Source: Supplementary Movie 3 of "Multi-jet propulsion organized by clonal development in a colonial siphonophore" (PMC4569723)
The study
The authors film swimming colonies of the physonect siphonophore Nanomia bijuga, hand-collected at Friday Harbor, and measure the movements of the colony, its jet-producing members (nectophores) and the water they eject. Nectophores are genetically identical clones that lie in one plane along a central axis and together form the nectosome. They bud one after another near the pneumatophore (float) at the anterior end, so the youngest are closest to the float. Behind the nectosome trails the siphosome, with the feeding and reproductive members.

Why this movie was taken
It is one of several recordings of whole-colony swimming. One untreated colony in a glass vessel, single panel, greyscale; the look fits the paper's bright-field collimated light method. No stain or fluorescent marker is used; contrast comes from the animal itself. The paper states that all images were taken at 1,000 frames per second; the playback rate is not given, and the file repeats frames (about 440 of 1,319 are distinct). No clock or scale bar; collected nectosomes were under 2 cm long.

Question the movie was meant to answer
When does each nectophore contract relative to the others, and how does the colony move as they do?

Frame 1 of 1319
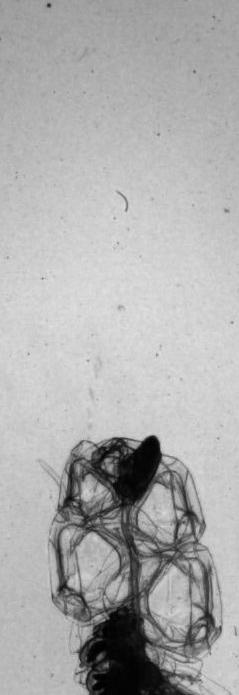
This small *Nanomia* colony moves by jet propulsion shared among genetically identical swimming bells. The pneumatophore, dark because its gas and pigment block or bend the light, marks the anterior end. Beside it sits a crowded cluster that is probably young nectophore buds, and below it two smaller and two larger nectophores flank the central stem, in keeping with growth away from the budding zone. The siphosome, with its feeding and reproductive members, trails behind; only its dense front part is in view, so its length cannot be judged yet.

Each nectophore encloses a water-filled chamber in stiff, transparent mesoglea. In siphonophores and other hydrozoan bells, striated muscle lining the chamber contracts and drives water out through an opening narrowed by the velum; the elastic mesoglea then helps the bell reopen and refill. Nerves in the stem can recruit the bells together or separately, so the movie tests who fires when, and what thrust and turning follow.

For now the larger nectophores appear relaxed and full: their chambers are wide, with walls bowed outward, and their openings sit at the lower outer corners, aimed backward and somewhat outward. The colony is probably poised before a swim, with open water ahead of the float, but one frame cannot exclude coasting or late refilling.

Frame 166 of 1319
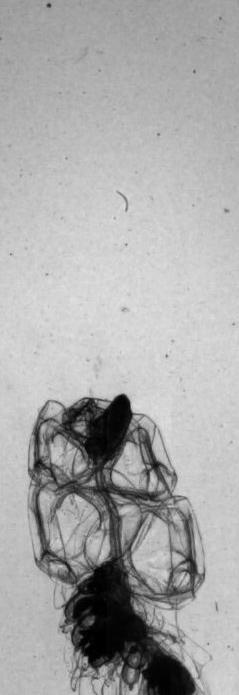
The colony fires one swimming bell alone: the smaller, younger nectophore beside the float contracts while its two larger, older neighbours stay wide and full. Its chamber rounds up and narrows, and its walls thicken inward as muscle squeezes mesoglea that cannot be compressed. By the current frame the chamber is widening again, in keeping with elastic recoil and refilling.

The colony speeds up during this squeeze, then slows, and its anterior end swings away from the firing bell, tilting the stem and towing the siphosome behind. A backward, outward jet this far forward probably acts on a long lever arm, so even a small bell can turn the colony. The ejected water itself is not visible. Firing by one bell suggests that nerves recruited it separately.

The colony was already creeping forward before this pulse, so it was probably coasting at the start rather than poised; the small nectophore opposite, whose chamber opened slightly early on, may have just fired.

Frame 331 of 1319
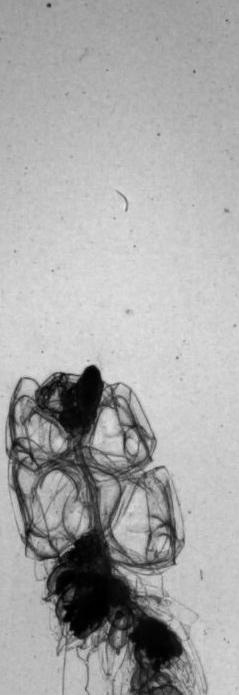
The younger nectophore that fired completes its refill while the colony coasts on the momentum from that pulse. Its chamber widens most in the first third of the interval, then stays broad, with its opening now showing as an oval; the elastic mesoglea probably drives this recoil, with no further squeeze needed. The colony advances more slowly with time, and its sideways drift away from the fired bell fades even more, so drag is using up the momentum. The siphosome follows passively. The broadside bells and trailing zooids probably make sideways motion costly.

The two larger, older nectophores stay full through nearly all of the coast. At the very end the one across the stem from the fired bell begins to change: its mouth broadens at the rear and its outer flank starts to draw toward the stem, so it is probably starting to contract. Its partner on the fired side stays wide. The colony has at most just begun to speed up, as expected so early in a squeeze. If this continues, the nervous system has switched from a young bell on one side to an older bell on the other, whose jet should push the front back.

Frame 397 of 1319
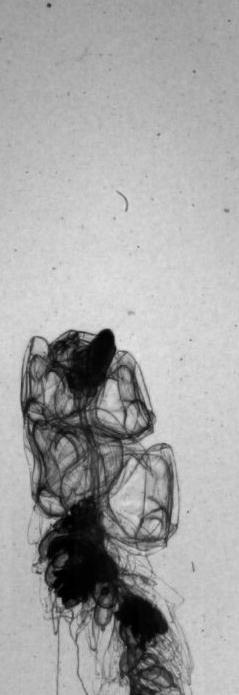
Three of the four bells now contract in quick succession, on both sides of the stem. The older bell across from the first-fired one leads, its chamber narrowing and its wall folds crowding together until it is close to its tightest in the current frame. Before mid-interval both young bells join almost together. In the one that fired before, an extra fold appears in the mouth, probably the velum being pushed outward, and the chamber then pulls away from its outer wall; in the one opposite, the outer wall draws in and the chamber starts to grey. The older bell on the first-firing side stays wide and clear.

The coast ends abruptly. The float's forward speed climbs about fivefold and has already more than doubled before the young bells start, so the older bell's jet probably supplies much of the thrust. The float also moves sideways, away from that older bell, while the siphosome swings the other way, partly undoing the earlier tilt. This drift eases late, as expected once a young bell on the other side pushes back.

An older bell followed by an opposed young pair fits excitation spreading through the stem, where giant axons and a nerve network reach the nectophores [PMC13327542], but separate pacemakers in the bells could also produce it.

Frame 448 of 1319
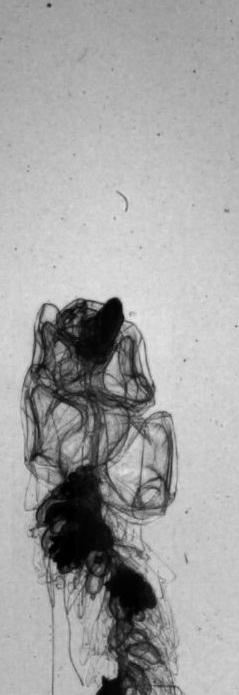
The older nectophore refills while both young bells, on opposite sides of the stem, squeeze to their tightest. The older bell's chamber reopens into a broad, clear space, and the oval at its mouth, probably the velum bulging outward with the jet, fades around mid-interval. The young chamber ahead of it darkens, its folds crowd together and its outer flank caves inward. The young chamber across the stem slims to a grey column with a widening gap between it and the outer bell wall, as it did in its first pulse, and its mouth is pushed toward the outer corner. These two squeezes run almost in step.

The colony advances fastest early, then loses about a quarter of that speed. The older bell's jet has probably ended, and the two smaller bells do not fully offset drag. Their opposed sideways thrusts should largely cancel, and the float's sideways drift does fade somewhat, while the siphosome keeps swinging toward the side of the older bell, bringing the colony closer to straight.

The older bell on the first-firing side alone stays wide. The young pair contracting together after the older bell fits a signal that crosses the stem, but shared timing of separate pacemakers could also produce it.

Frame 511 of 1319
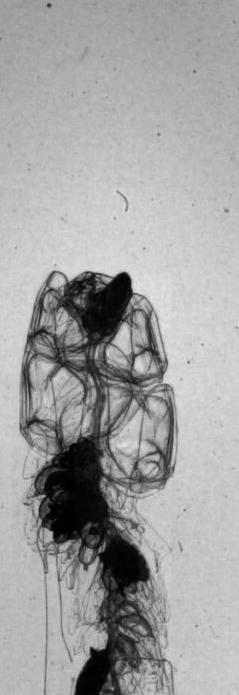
Both young bells now relax and refill, ending a sequence that used three of the four bells. In the one ahead of the older bell that led, the crowded, dark wall folds spread apart early, and by about two-thirds of the interval its chamber is broad. In the one across the stem, the slim chamber widens back toward its outer wall and the crumpled mouth opens into a clear ring. Recoil of the mesoglea probably powers both. The two older bells stay open.

The colony keeps a nearly steady forward pace, although it would be expected to slow if it were only coasting. The last part of the young bells' jets probably still adds thrust early on, and momentum carries the colony later. The float still drifts away from the side where two bells fired while the siphosome moves toward it, so the turn outlasts the squeezes; the single bell on the other side did not cancel it. The two sides of the nectosome now line up more evenly. All four bells appear open, leaving any of them mechanically ready for another pulse.

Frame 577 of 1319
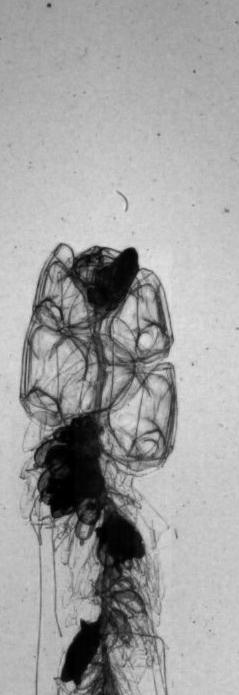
The colony is now coasting, with no nectophore clearly squeezing. All three bells that just fired, the older one and the two young ones, keep broad, clear chambers after refilling, and the older bell on the first-firing side also stays wide. The float still moves forward, but its pace falls by about a quarter across the interval, so momentum is probably carrying the colony while drag removes it.

The turn also persists. The float keeps drifting away from the side where two bells fired, while the siphosome shifts slightly toward it. Rotation set up by the unequal jets probably accounts for this, since no new jet is evident, and the stem now lies closer to the swimming direction.

The mouths of both bells on that side gradually show as clearer ovals, and the younger bell opposite has a more distinct mouth too. Because this occurs on both sides without clear chamber narrowing, a slow roll of the colony is the likelier cause, although the earliest start of a new squeeze cannot be excluded.

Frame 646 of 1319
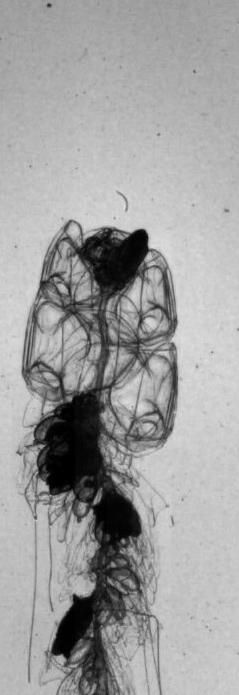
The colony keeps coasting, and no nectophore fires. All four chambers stay broad, with no sustained inward movement of their walls, so forward travel still comes from momentum. The float advances in nearly equal steps, slowing only gradually, so drag is spending that momentum bit by bit.

The turn also continues, although the bells that started it have long refilled. The float moves steadily away from the side where two bells fired, the hind siphosome swings the other way, and the bells on that side advance slightly farther than the float. This is rotation of the whole colony, probably inertial. It brings the siphosome closer in line behind the nectosome, undoing more of the earlier bend.

The mouth of the younger bell across the stem becomes less clear late on, while its chamber keeps its width. Continued slow rolling probably explains this, though the first moments of a squeeze could look similar. The pause shows that refilled bells do not fire at once; the next pulse probably awaits a nervous command.

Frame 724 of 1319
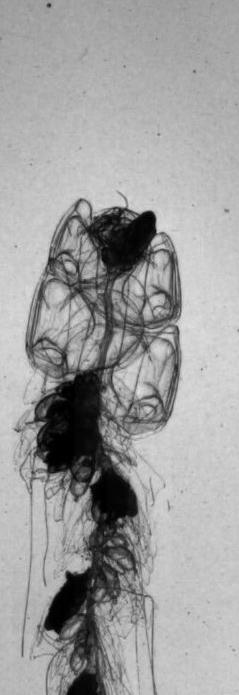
The colony coasts through nearly the whole interval, then the younger nectophore on the first-firing side probably begins a new squeeze. The round outline of its mouth stays much the same until late, when an extra curved fold abruptly appears just outside it, as if the velum were being pushed outward by rising pressure in the chamber. The same fold marked the start of this bell's previous squeeze. The chamber itself has not clearly narrowed. The slow roll I invoked for earlier mouth changes fits this sudden, local one less well, but one late change cannot confirm firing.

The float still advances and drifts sideways in nearly equal steps, with no surge yet, while the siphosome continues swinging toward the opposite side, where two bells fired. Momentum and residual rotation therefore still account for the motion. Both bells on that side remain open, and the older bell behind the suspected one shows no clear squeeze. If the jet develops, it should oppose the present turn and push the float back.

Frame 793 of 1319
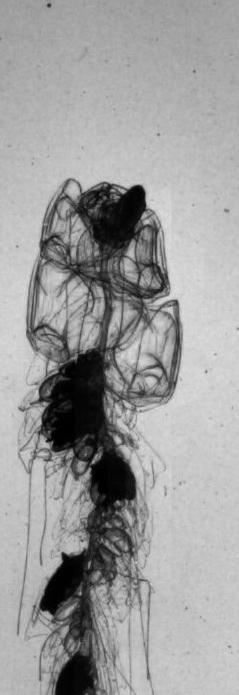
The suspected squeeze is real: the younger nectophore on the first-firing side fires for the third time. Its mouth swells against the outer corner early. Its chamber then narrows to a darker, slim column, mostly in the second half, while a clearer gap opens between chamber and outer wall, as expected when subumbrellar muscle pulls inward against mesoglea. It has not yet begun to refill.

The colony responds with a delay. The float keeps its earlier pace at first, then advances faster and swings back away from the firing bell, reversing its drift, while the firing side moves ahead of the other. This torque, probably from a jet far forward of the colony's center of mass, reverses the leftover turn; in other *Nanomia* colonies, single bells near the float likewise turn the colony because of their long lever arm [PMC6784285].

The older bell behind it stays broad. This young bell fires with no older bell before it, which weakens a fixed back-to-front signal and favors separate recruitment. The younger bell opposite shows a narrowing mouth oval, which rolling could explain.

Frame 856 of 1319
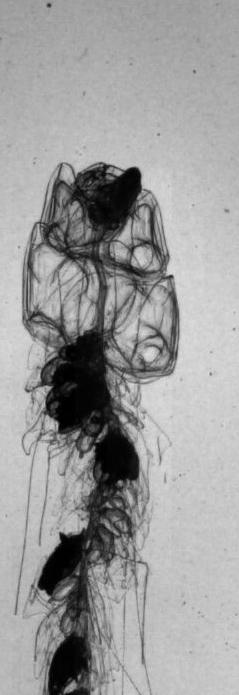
The younger bell that just fired passes from squeeze to early refill. Its chamber is still slim, but the dark wall shading thins and its mouth opens from a crumpled fold into a clear ring, as expected if the velum is relaxing and water can re-enter. The slow change fits passive recoil of the mesoglea.

Its turning effect is spent soon after mid-interval. The float drifts away from this bell at first, then stops drifting, while the bells on the firing side advance farther than those opposite and the siphosome swings toward that side. Forward speed drops by about a third as this jet ends, then recovers in the second half.

That recovery may have a source: the younger bell across the stem is probably starting to contract. Its mouth draws inward from the older bell's shoulder and its chamber becomes greyer and more folded. Rolling could mimic this, but an opposing jet would also explain the arrested drift. Both older bells stay broad, so the young bells appear to be doing the steering, probably in alternation.

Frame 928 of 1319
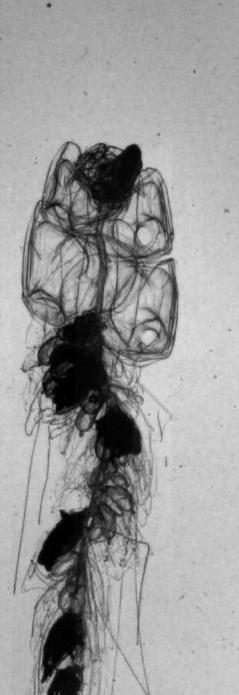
The young bells do alternate here: the contraction I suspected across the stem is real, and it follows the other young bell's pulse before that bell has fully refilled. In the newly firing bell, the chamber darkens and draws away from its outer wall during the first half, opening a clearer gap there; simple rolling would explain this less well. Its folds then spread, and by the current frame the chamber is broader and paler, so the muscle has probably relaxed and the mesoglea is recoiling.

The earlier-fired bell keeps an open, ring-like mouth while its chamber clears, consistent with continued refilling. Both older bells stay broad.

The float holds its pace while the bell squeezes, then slows by about a fifth, with almost no sideways drift, and the siphosome follows along much the same line. The second jet probably offsets drag for a while and balances the remaining turn from the first. Staggered young bells can therefore hold a heading much as a synchronous pair would, though leftover momentum also contributes.

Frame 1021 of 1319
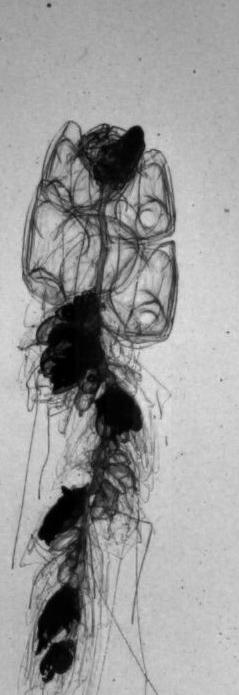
The younger bell that fired last finishes refilling, and the colony returns to coasting. The remaining dark folds along that bell's outer side thin out mostly in the first third of the interval, and its chamber then stays broad and pale, close against its outer wall. This quick-then-quiet reopening again fits elastic recoil of the mesoglea, as in the first pulse. The younger bell opposite keeps its clear, ring-like mouth and a wide chamber, so its refill also appears complete. Both older bells stay open, with no clear squeeze.

The float keeps advancing, only a little more slowly as the interval goes on, so momentum from the two staggered pulses probably carries the colony against drag. The heading is not perfectly balanced: the float drifts slightly away from the last-fired bell, while the siphosome shows no consistent sideways shift. That slow turn of the front fits a small leftover torque from the second jet, so the alternation I described probably limits turning rather than cancelling it exactly.

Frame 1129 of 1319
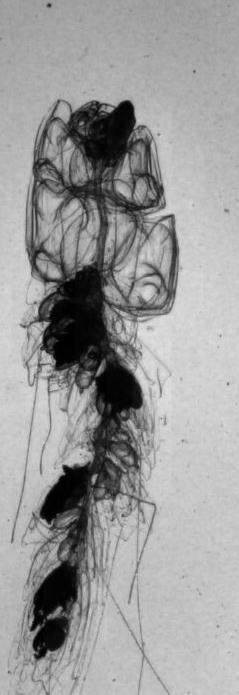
The young bell that led the earlier alternating pair fires again, ending the coast. Its ring-like mouth stays open at first, then stretches into an oval near mid-interval. Its chamber afterwards darkens, slims and pulls away from the outer wall, while the mouth pushes toward the outer corner, as expected when subumbrellar muscle raises pressure behind the velum. It still looks squeezed.

The colony responds mainly in the last third: the float roughly doubles its forward pace, and its slight drift toward this bell reverses into a sharp swing away. The front of the nectosome turns while the older bells hardly move sideways, consistent with torque from a jet well forward.

The young bell opposite darkens near its inner side late on, and the older bell behind that one shows a clearer mouth. Both could be starting to squeeze, but the colony also rolls, since the float and buds change profile. The third older-versus-young comparison is simpler: the older bell behind the firing one stays broad, again supporting separate recruitment.

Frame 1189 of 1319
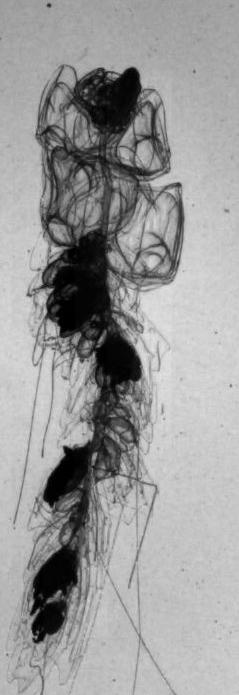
The older nectophore across the stem now fires, confirming one of the squeezes I suspected, while the young bell that led passes its tightest point and starts to refill. The older bell's chamber darkens and its folds crowd together through the interval. Its outer flank draws toward the stem more than the opposite flank shifts, so contraction explains this better than drift, though rolling may add to it. It still looks squeezed. The young bell's chamber stays slim and dark through the first half, then begins to pale and broaden as its mouth opens into a clear ring, consistent with mesogleal recoil.

The float first continues away from the young bell, then reverses about a third of the way through and moves away from the older bell as that jet takes over. Its forward pace keeps rising and reaches about twice that of the young bell's pulse, so the overlapping pulses sustain thrust while their torques oppose, and the larger bell probably supplies most of the drive. The hind siphosome advances only about half as far as the float, probably because the flexible stem takes up slack before transmitting the pull.

The young bell ahead of the firing one shows no clear squeeze, so its late darkening was probably rolling.

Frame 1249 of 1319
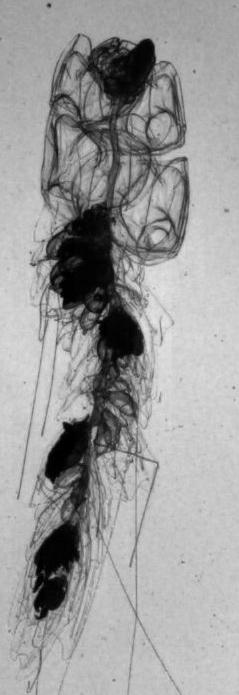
The older nectophore that was squeezing reaches its strongest contraction early and then begins to refill. Its chamber stays grey and tightly folded in the first third, when the folds at its mouth look most crumpled. Its outer half then clears and broadens while the inner part near the stem remains greyer, so recoil of the mesoglea is probably still incomplete. The young bell across the stem finishes its own refill, its mouth rounding into a wide ring, and the older bell behind it stays open and unused.

The colony loses speed as the jet ends: the float advances quickest early and about a third more slowly by the end, still drifting away from the recently squeezed side, whose bells move farther forward. The siphosome now travels about three-quarters as far as the float, closer than before, supporting the idea that the stem had slack to take up.

The young bell ahead of the refilling one shows a more sharply folded mouth late on. It may be starting to fire, repeating the earlier older-then-younger order, but its chamber has not clearly narrowed and rolling remains possible.

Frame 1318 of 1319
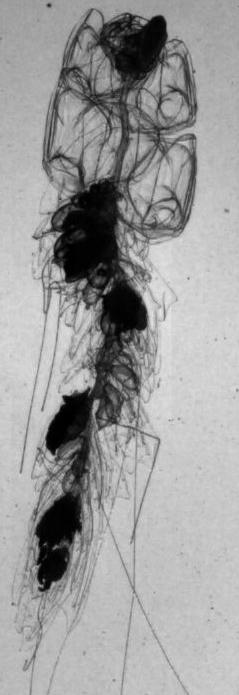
The older nectophore completes most of its refill and the colony returns to coasting, with no confirmed new squeeze. The grey folds on that bell's inner side spread gradually until its chamber is broad and pale, in keeping with mesogleal recoil. The young bell ahead of it keeps a folded mouth but its chamber does not narrow, so the firing I suspected there is not supported. The older bell across the stem keeps a wide chamber while its mouth gradually flattens; rolling could do this, though the first moments of a squeeze cannot be excluded.

The float slows by about a quarter and keeps drifting away from the recently fired side, so momentum and leftover rotation persist. The siphosome now moves forward at least as far as the float, so the trailing colony is catching up after its earlier lag.

Across the movie, bells fire singly or in overlap, once with both young bells almost in step, but never as one synchronous set. The young bells visibly turn the front, probably through their long lever arm, while the largest surges come when an older bell fires.

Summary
This *Nanomia* colony swims by sharing jet propulsion among cloned bells. In each nectophore, muscle squeezes the chamber, water probably leaves through the velum-narrowed mouth, and mesogleal recoil refills it. Frame numbers stand in for times, because the playback rate is unknown.

A younger bell beside the float fires alone (tightest near 115–130), swinging the front away from it, and the colony then coasts. Across the stem, the older bell fires from about 320 (tightest near 400), and both young bells, on opposite sides, join almost together from about 360 (tightest near 440–450). A long coast ends when the first young bell fires again (about 724–815), followed by the young bell opposite (tightest near 885), and the heading steadies. After another coast, the first young bell fires a fourth time (from about 1070, tightest near 1150–1165), overlapping with the older bell opposite (tightest near 1200). All are refilled or nearly so by 1318.

The float advances about two nectosome lengths. Momentum bridges the pauses, while the siphosome follows and comes into line.

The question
The movie answers this largely for timing and direction. I count eight contractions, single or overlapping, and no synchronous firing of the whole set. Order is not fixed: an older bell precedes both young bells at 320–450, young bells alternate across the stem at 724–928, and a young bell precedes the opposite older one at 1070–1200. Single young bells raise forward speed modestly and swing the front away from themselves (by 166, 793 and 1129). The older bell accompanies the two large surges, the first to about five times the coasting speed, which begins before the young bells join. This fits earlier work in which large rear bells give thrust and bells near the float give torque [PMC6784285]. Opposing pulses limit the turn (928).

True intervals and speeds cannot be given. The ejected water is invisible, rolling blurs contraction onsets, and one colony with few pulses cannot establish a rule linking bell age to role.

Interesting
1. The older bell on the first-firing side never clearly contracts, while its neighbours do. It could be held in reserve, have a higher threshold, or be damaged. I am fairly sure of its inactivity, except for a possible onset at 1318, but unsure why. Longer recordings, escape stimuli and nerve recordings could separate these.

2. Firing order changes between sequences, yet the first young bell starts its four pulses at roughly even spacing (about 50, 360, 724 and 1070), while the others fire less often. Each bell may run its own rhythm; pacemakers in the nectophore nerve ring have been proposed for asynchronous swimming, with some spread between bells through the stem [PMC13327542]. Three intervals are too few to be sure. Confidence is moderate against one fixed wave and low for a private rhythm. Longer recordings, and cutting the stem at different levels while tracking each bell, would test this.

3. The hind siphosome advances only about half as far as the float near 1189 and is catching up by 1318. A flexible stem may take up slack and smooth the pulsed thrust; bending could produce the same lag. Confidence is moderate for the lag and low for smoothing. Tracking stem length and curvature, with flow imaging and the siphosome shortened or removed, would test it.

